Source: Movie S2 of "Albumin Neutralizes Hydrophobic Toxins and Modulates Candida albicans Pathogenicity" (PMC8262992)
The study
The authors add albumin, an abundant serum protein, to cell culture models of infection with the fungus Candida albicans and test whether it changes how the fungus grows and affects host cells.

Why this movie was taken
It is one of a pair; Movie S1 shows infection without added albumin, and this one shows infection with human albumin in the medium. A confluent layer of human embryonic kidney cells (HEK293A) in a 24-well plate was infected with C. albicans yeast cells. The medium contains propidium iodide (PI, red), a dye that enters cells that have lost membrane integrity and binds their DNA. Single panel, bright field with the red channel overlaid, 10x magnification, one picture every 20 min, stated to cover 18 h; the file has about 60 distinct frames, slightly more than that implies. No clock is printed. Scale bar 200 µm. The albumin dose is not given for the movie (0.1 to 10 mg/ml were used; 10 mg/ml is likely).

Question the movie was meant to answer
With albumin present, does the PI signal in infected kidney cells change over time, and if so when, where and how much?

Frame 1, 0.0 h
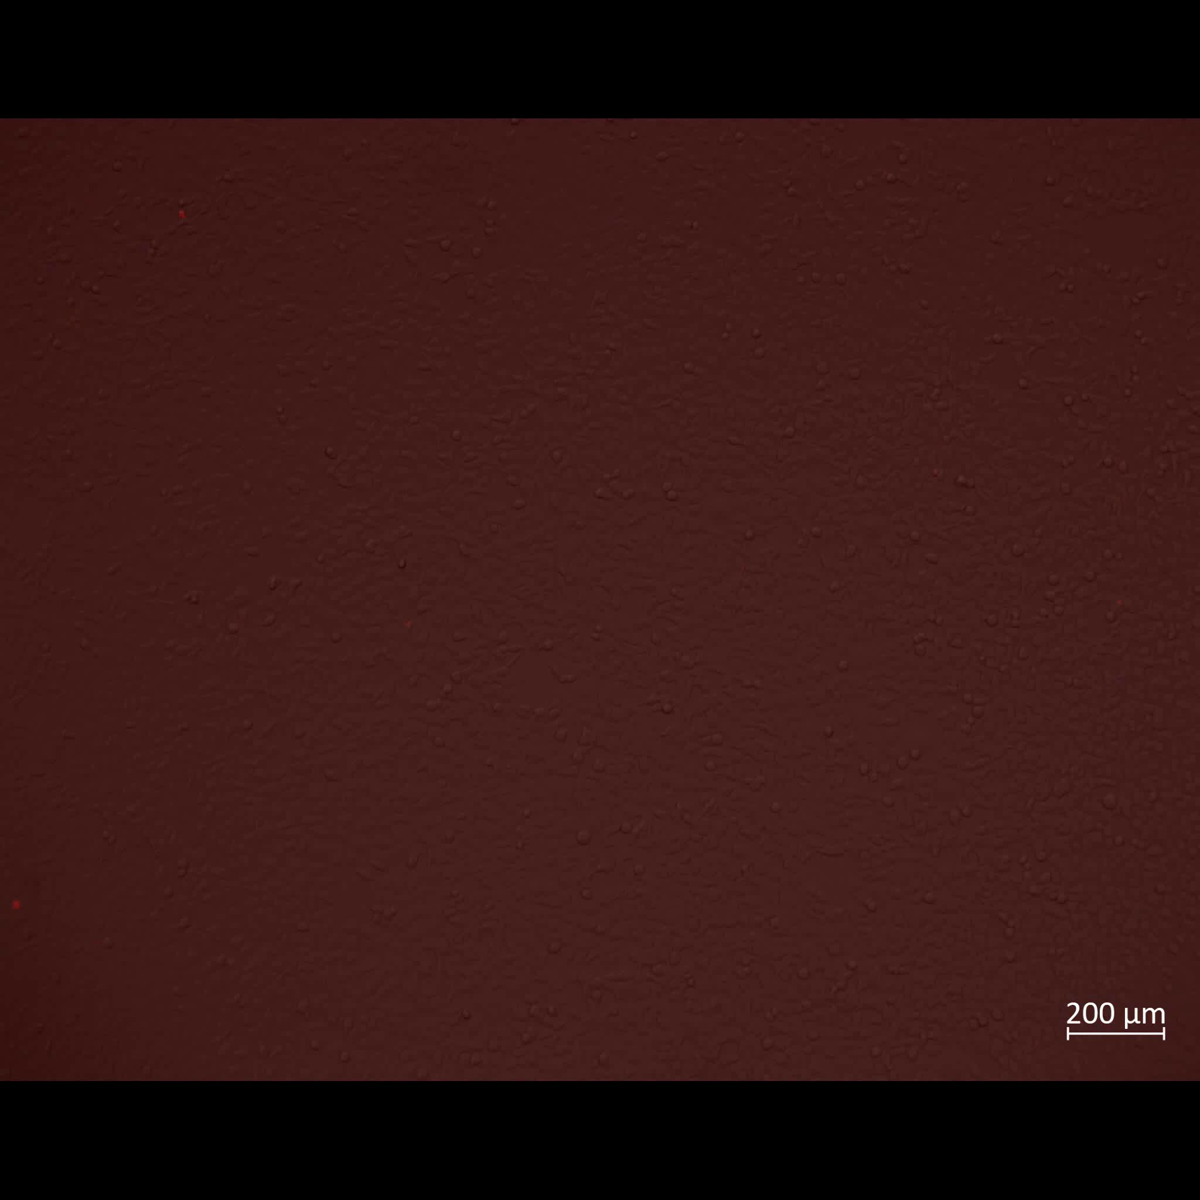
The kidney epithelial cells form an intact, living sheet at the start, with almost no membrane damage. The HEK293A cells cover the whole field as a finely textured layer, and only about four or five tiny points carry PI. Intact plasma membranes exclude PI; once a membrane fails, the dye enters, binds nucleic acid and fluoresces strongly, so these few points are probably the odd dead cells of any culture. The even haze everywhere is background, not uptake.

The scattered round bodies are roughly 20 µm across, which fits kidney cells rounded up for division or loosely attached. C. albicans yeast cells, about 5 µm, are barely resolvable here, and I see no filaments.

From other work, warmth and host-like medium switch these yeasts to hyphae within a few hours. The hyphae adhere, push into host cells and secrete candidalysin, a peptide toxin cut from Ece1 that permeabilises membranes. Damage therefore usually lags infection by hours. Albumin carries fatty acids and other hydrophobic molecules, so it might bind the toxin or other fungal products, but it could also feed the fungus or alter its growth. The experiment asks whether, when and where PI entry rises with albumin present; this near-zero start is the baseline.

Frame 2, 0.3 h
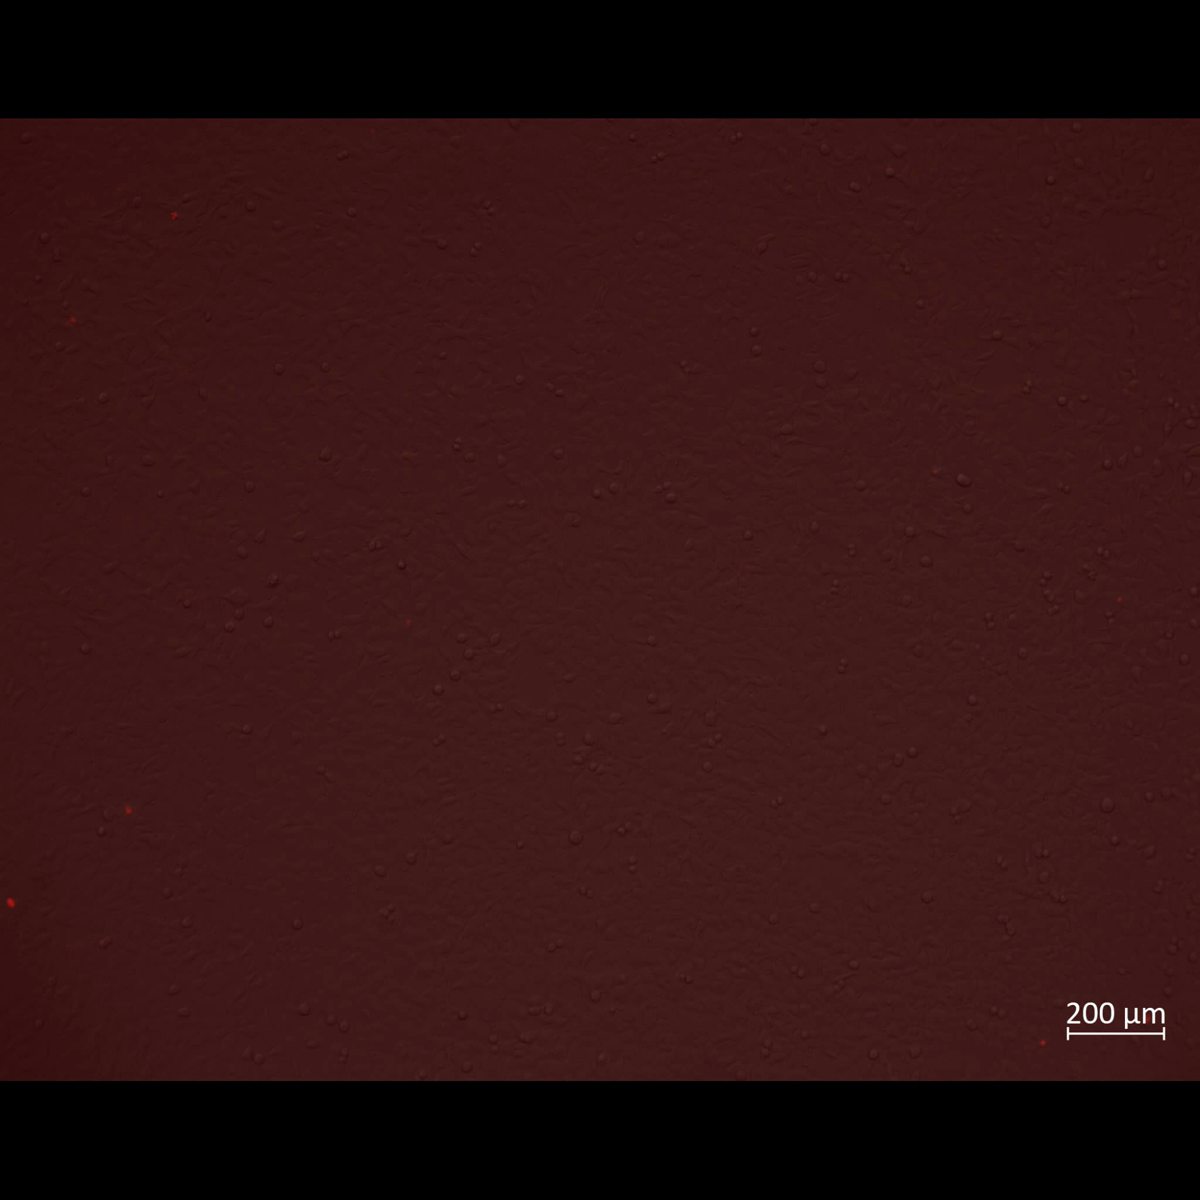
The kidney sheet stays intact, and membrane failure remains at the level of isolated cells. About eight points carry PI instead of four or five: three or four are new, the clear earlier ones all persist, and the one at the sheet's edge is brighter. The new points are scattered singly among unstained neighbours, which fits sporadic death or drifting dead cells better than a spreading fungal lesion. Such small counts, with slightly sharper image detail now, do not make a trend.

The rounded cells stand out more clearly, and many sit in pairs while excluding PI. Some are probably dividing, since mitotic HEK cells round up and split into paired daughters within about an hour, though loosely attached cells could look the same.

No filaments are visible. Twenty minutes is early for hyphae to form and damage cells, so this low PI signal says nothing yet about protection by albumin.

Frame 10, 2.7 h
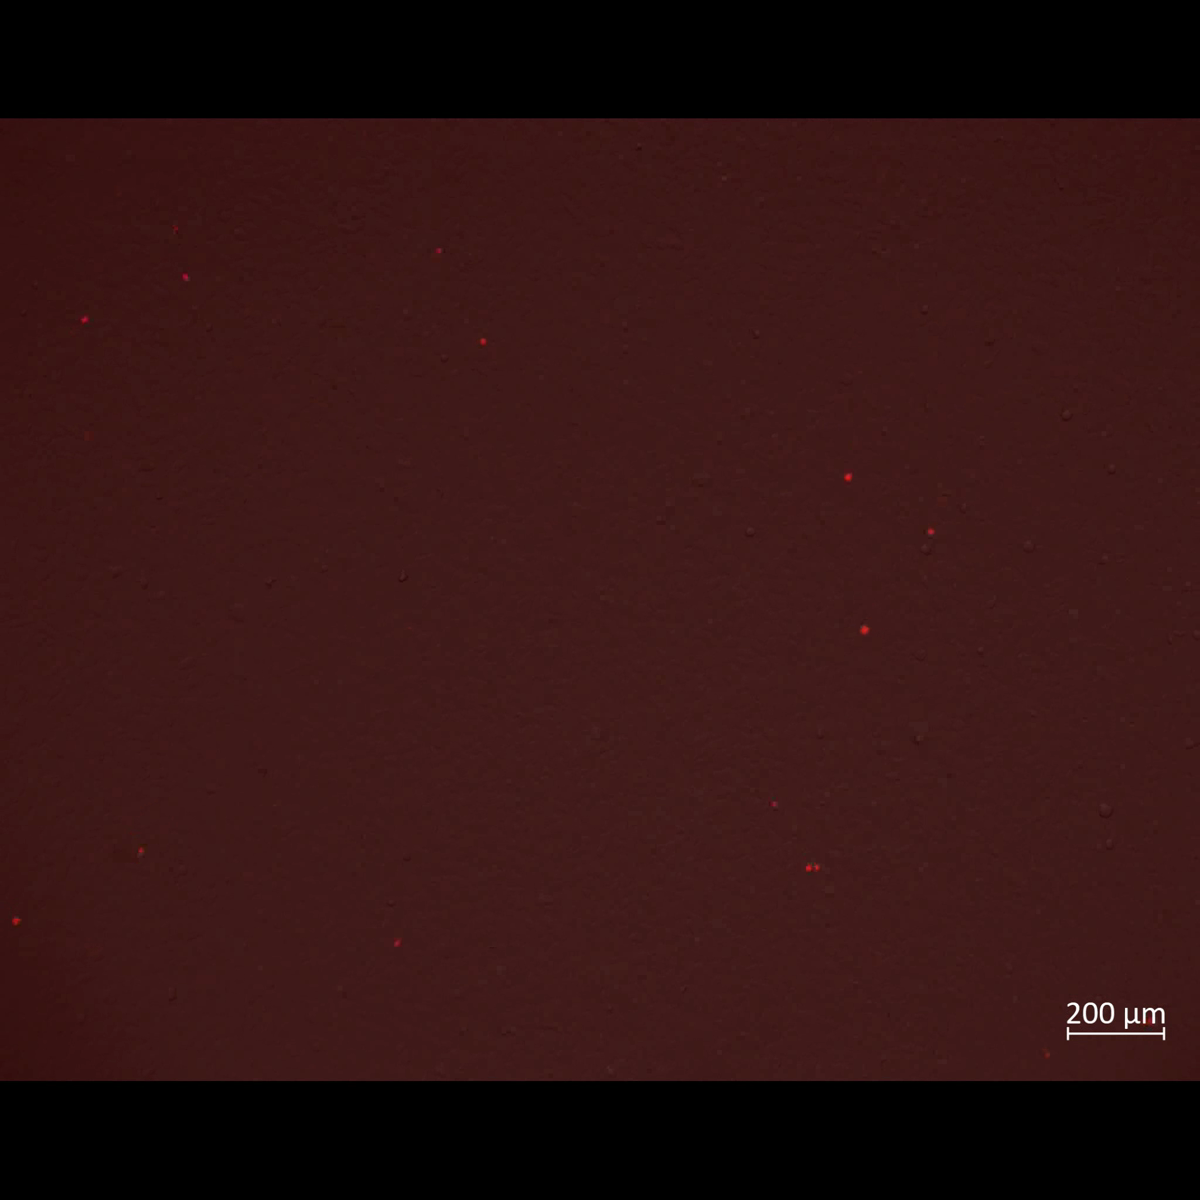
A few more kidney cells have lost membrane integrity, but the sheet as a whole survives. PI-positive points rise from about eight to roughly fifteen, counting faint ones, still a tiny fraction of the layer. Most of the increase comes between about 0.6 and 1.5 h; afterwards only occasional faint points join. Most stained cells then stay nearly in place and remain stained, as expected for dead nuclei, although one shifts about 60 µm before settling, so it was probably loose. Two cells that stain by 0.9 h about 30 µm apart have drawn together to about 20 µm, so this close pair is two dead cells rather than one fragmenting nucleus, possibly sister cells. No cluster spreads to neighbours and no filaments are resolved, so sporadic death and early fungal injury cannot be separated.

The rounded cells move and change partners up to about 1.5 h without a matching rise in PI. Most then drop from view together with the texture of the whole sheet as compression removes fine bright-field detail, so whether they flattened, divided or simply became invisible cannot be told. Albumin's effect cannot be judged yet.

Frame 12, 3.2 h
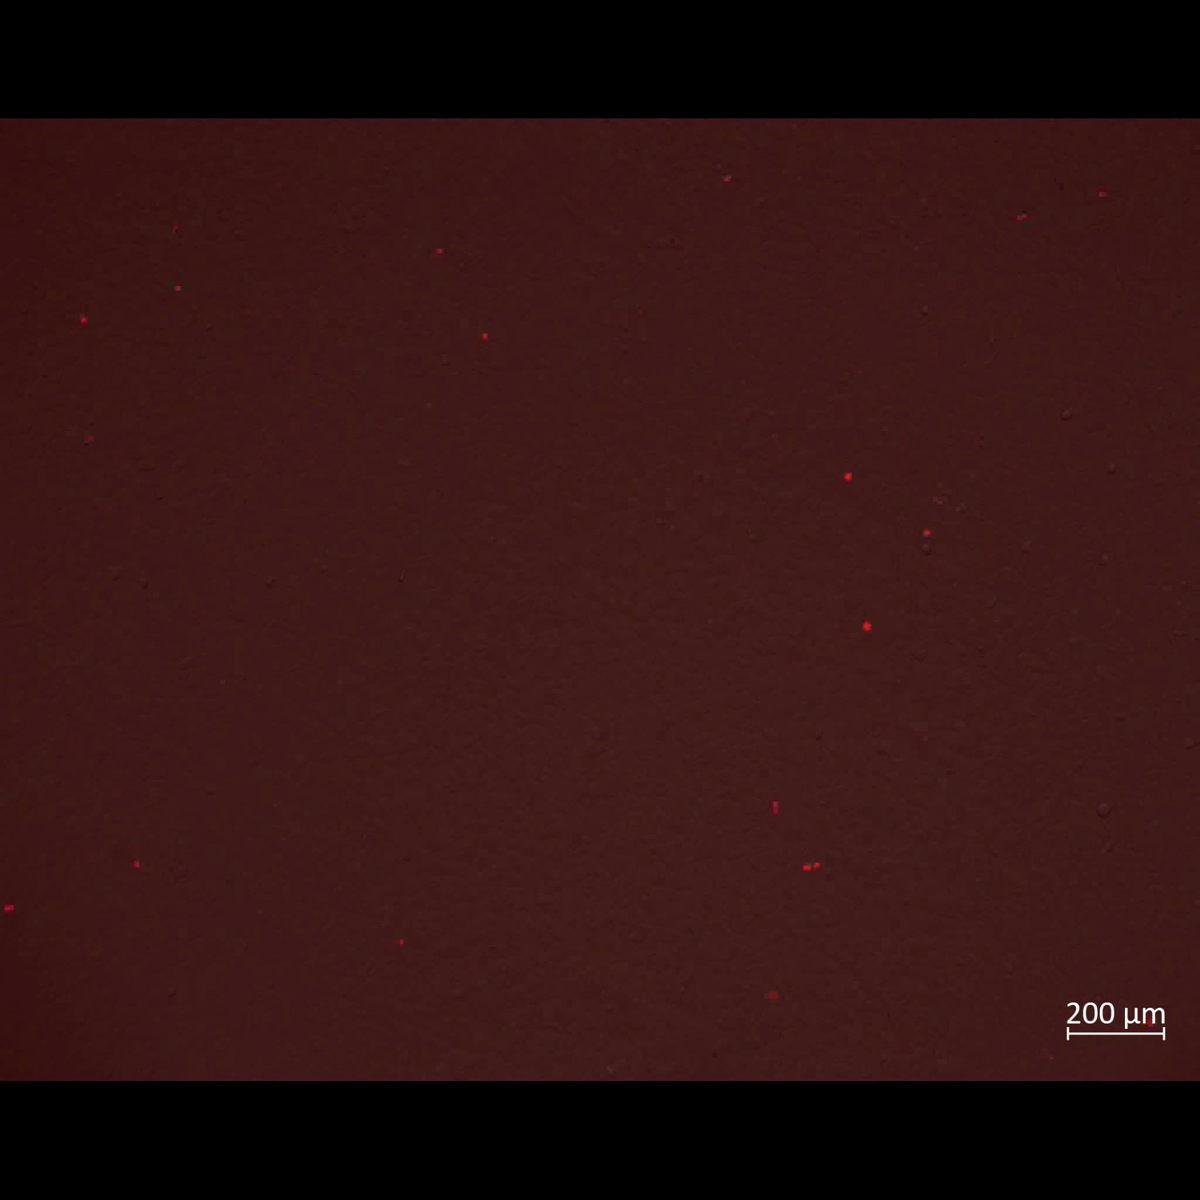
Membrane failure continues slowly, in single kidney cells, while the sheet stays intact. PI-positive points rise from about 15 to about 18-20. Four join, widely separated: one by 3.0 h, one that appears faintly then and strengthens by 3.2 h, and two seen only at 3.2 h, while one faint point at the margin nearly fades out. The strengthening point fits dye gradually reaching the nucleic acid of a newly leaky cell. One older point looks stretched, which is probably the smear of a dead cell that is shifting, because compression leaves a remnant at its old place; it is not evidence of a fragmenting nucleus.

Several stained cells shift 25 to 30 µm, in differing directions, while the brightest barely move. This suggests individual dead cells are detaching or being pushed by living neighbours, rather than the whole sheet drifting.

No focus of death spreads and no hyphae are resolved, so sporadic turnover and early fungal injury remain equally possible. In other C. albicans infections, substantial damage usually comes later, often 6-24 h after infection (PMC9246882), so low PI here cannot yet be credited to albumin.

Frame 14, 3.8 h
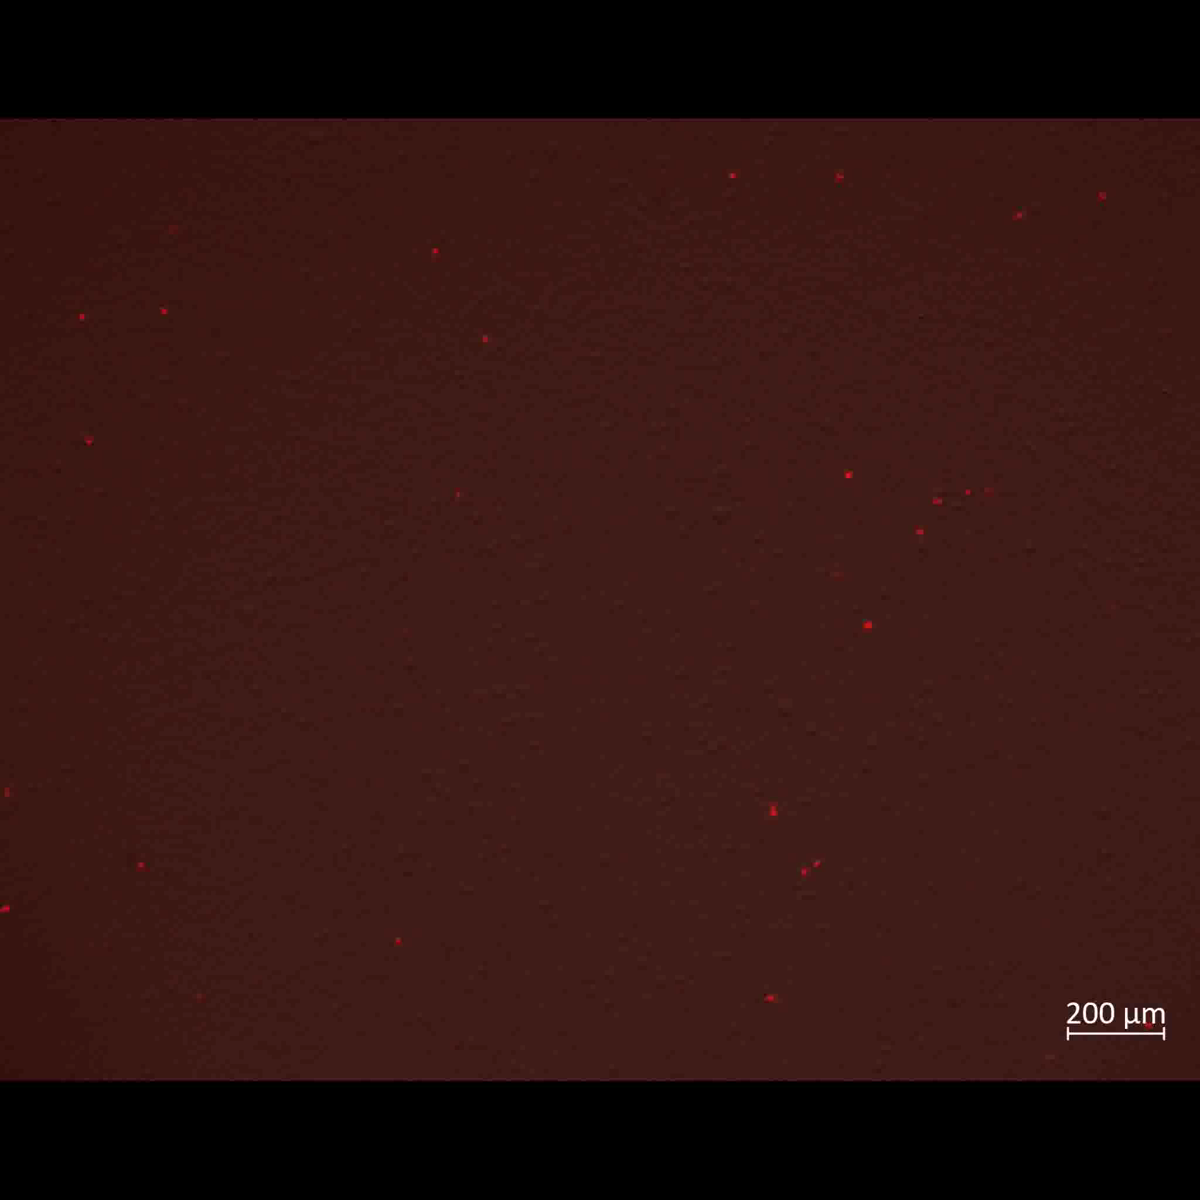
Membrane failure continues cell by cell at much the same pace as over the previous half hour, while the kidney sheet remains continuous and almost entirely PI-negative. PI-positive points rise from about 18-20 to about 27, though three or four of the new ones are faint and may have stained earlier, because faint points show only now that the compressed image is refreshed.

Most newcomers are scattered, but a faintly stained cell has brightened and two more points now lie beside it, forming a row about 100 µm long. This is the first hint of local grouping. It could be early injury around adhering fungus, or a loose clump of dying cells.

The close pair of stained cells seen since 0.9 h moves apart again, to about 30 µm, so both are loose dead cells carried separately. Another stained cell has shifted about 50 µm and is probably loosely attached.

No hyphae are resolved, so the fungus cannot yet be named as the cause, nor albumin's effect judged.

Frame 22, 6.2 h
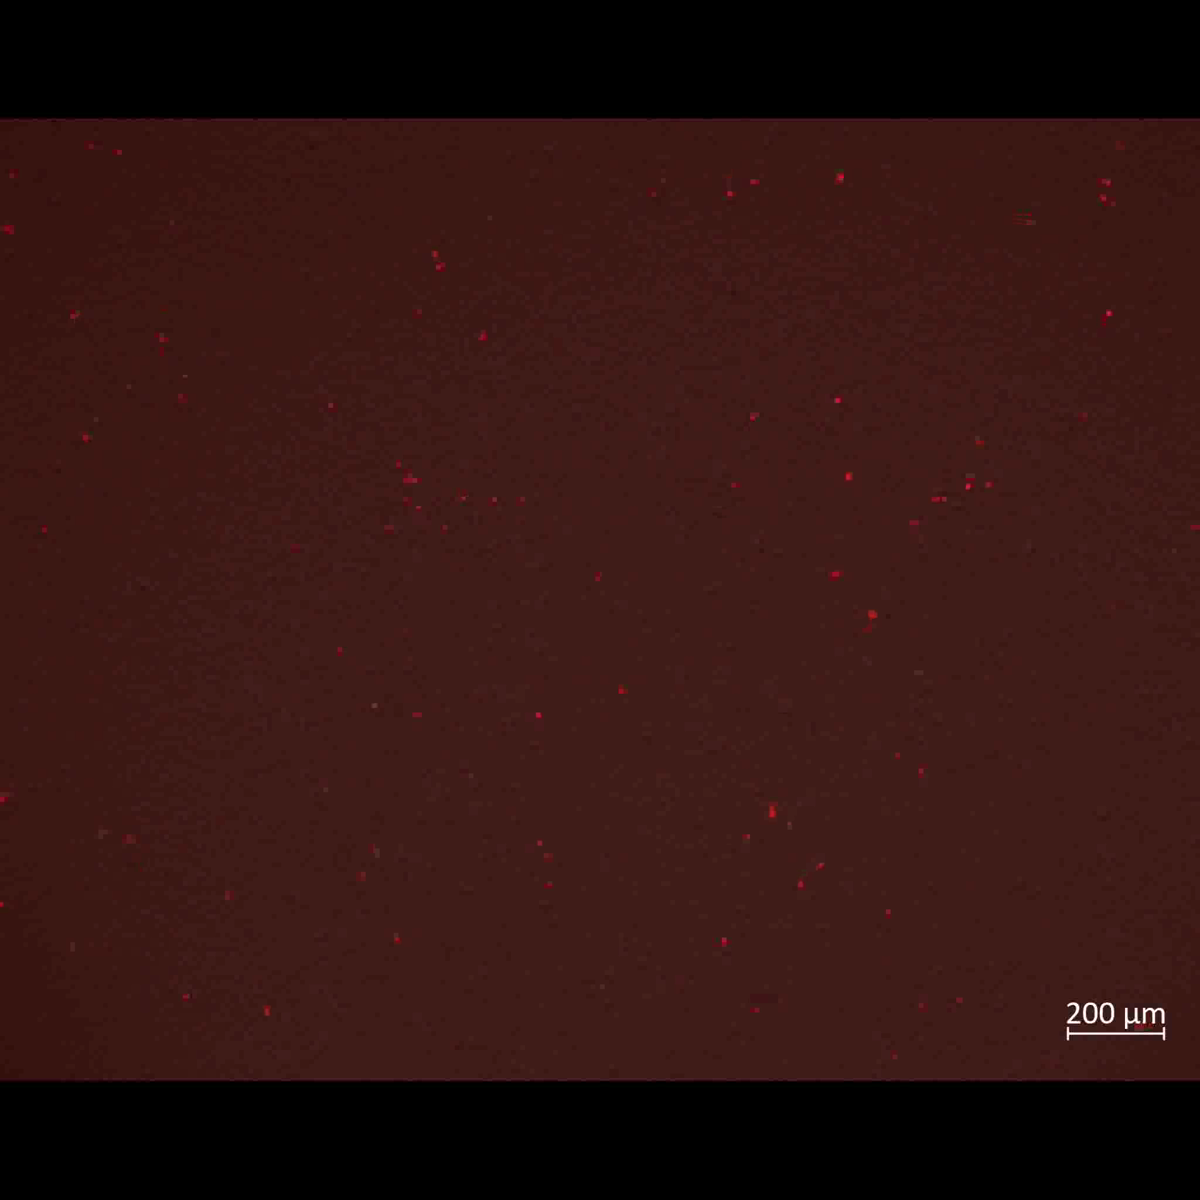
Kidney cells are now losing membrane integrity faster: PI-positive points rise from about 27 to roughly 80, though well over nine-tenths of the sheet still excludes the dye. The rise starts gently and steepens after about 5.3 h, with most newcomers staying stained in place, as dead nuclei would.

Death is also becoming local. Around one faint cell present at 3.8 h, neighbours join from 4.1 h and more by 5.9 h, making a loose patch of nine or ten over about 300 µm. The earlier row persists and gains members, and elsewhere second or third stained cells appear beside older ones. Many others still arise alone.

This acceleration with many small foci now favours fungal injury over the sporadic turnover I weighed equally before. Probably hyphae are reaching neighbouring cells or releasing candidalysin nearby, but none are resolved. If so, albumin has not abolished damage; only the untreated movie can show whether it delays it. A few older stained cells pale for a frame or two and then regain their signal, so this is compression rather than loss of dye, and the stained cells stay stained.

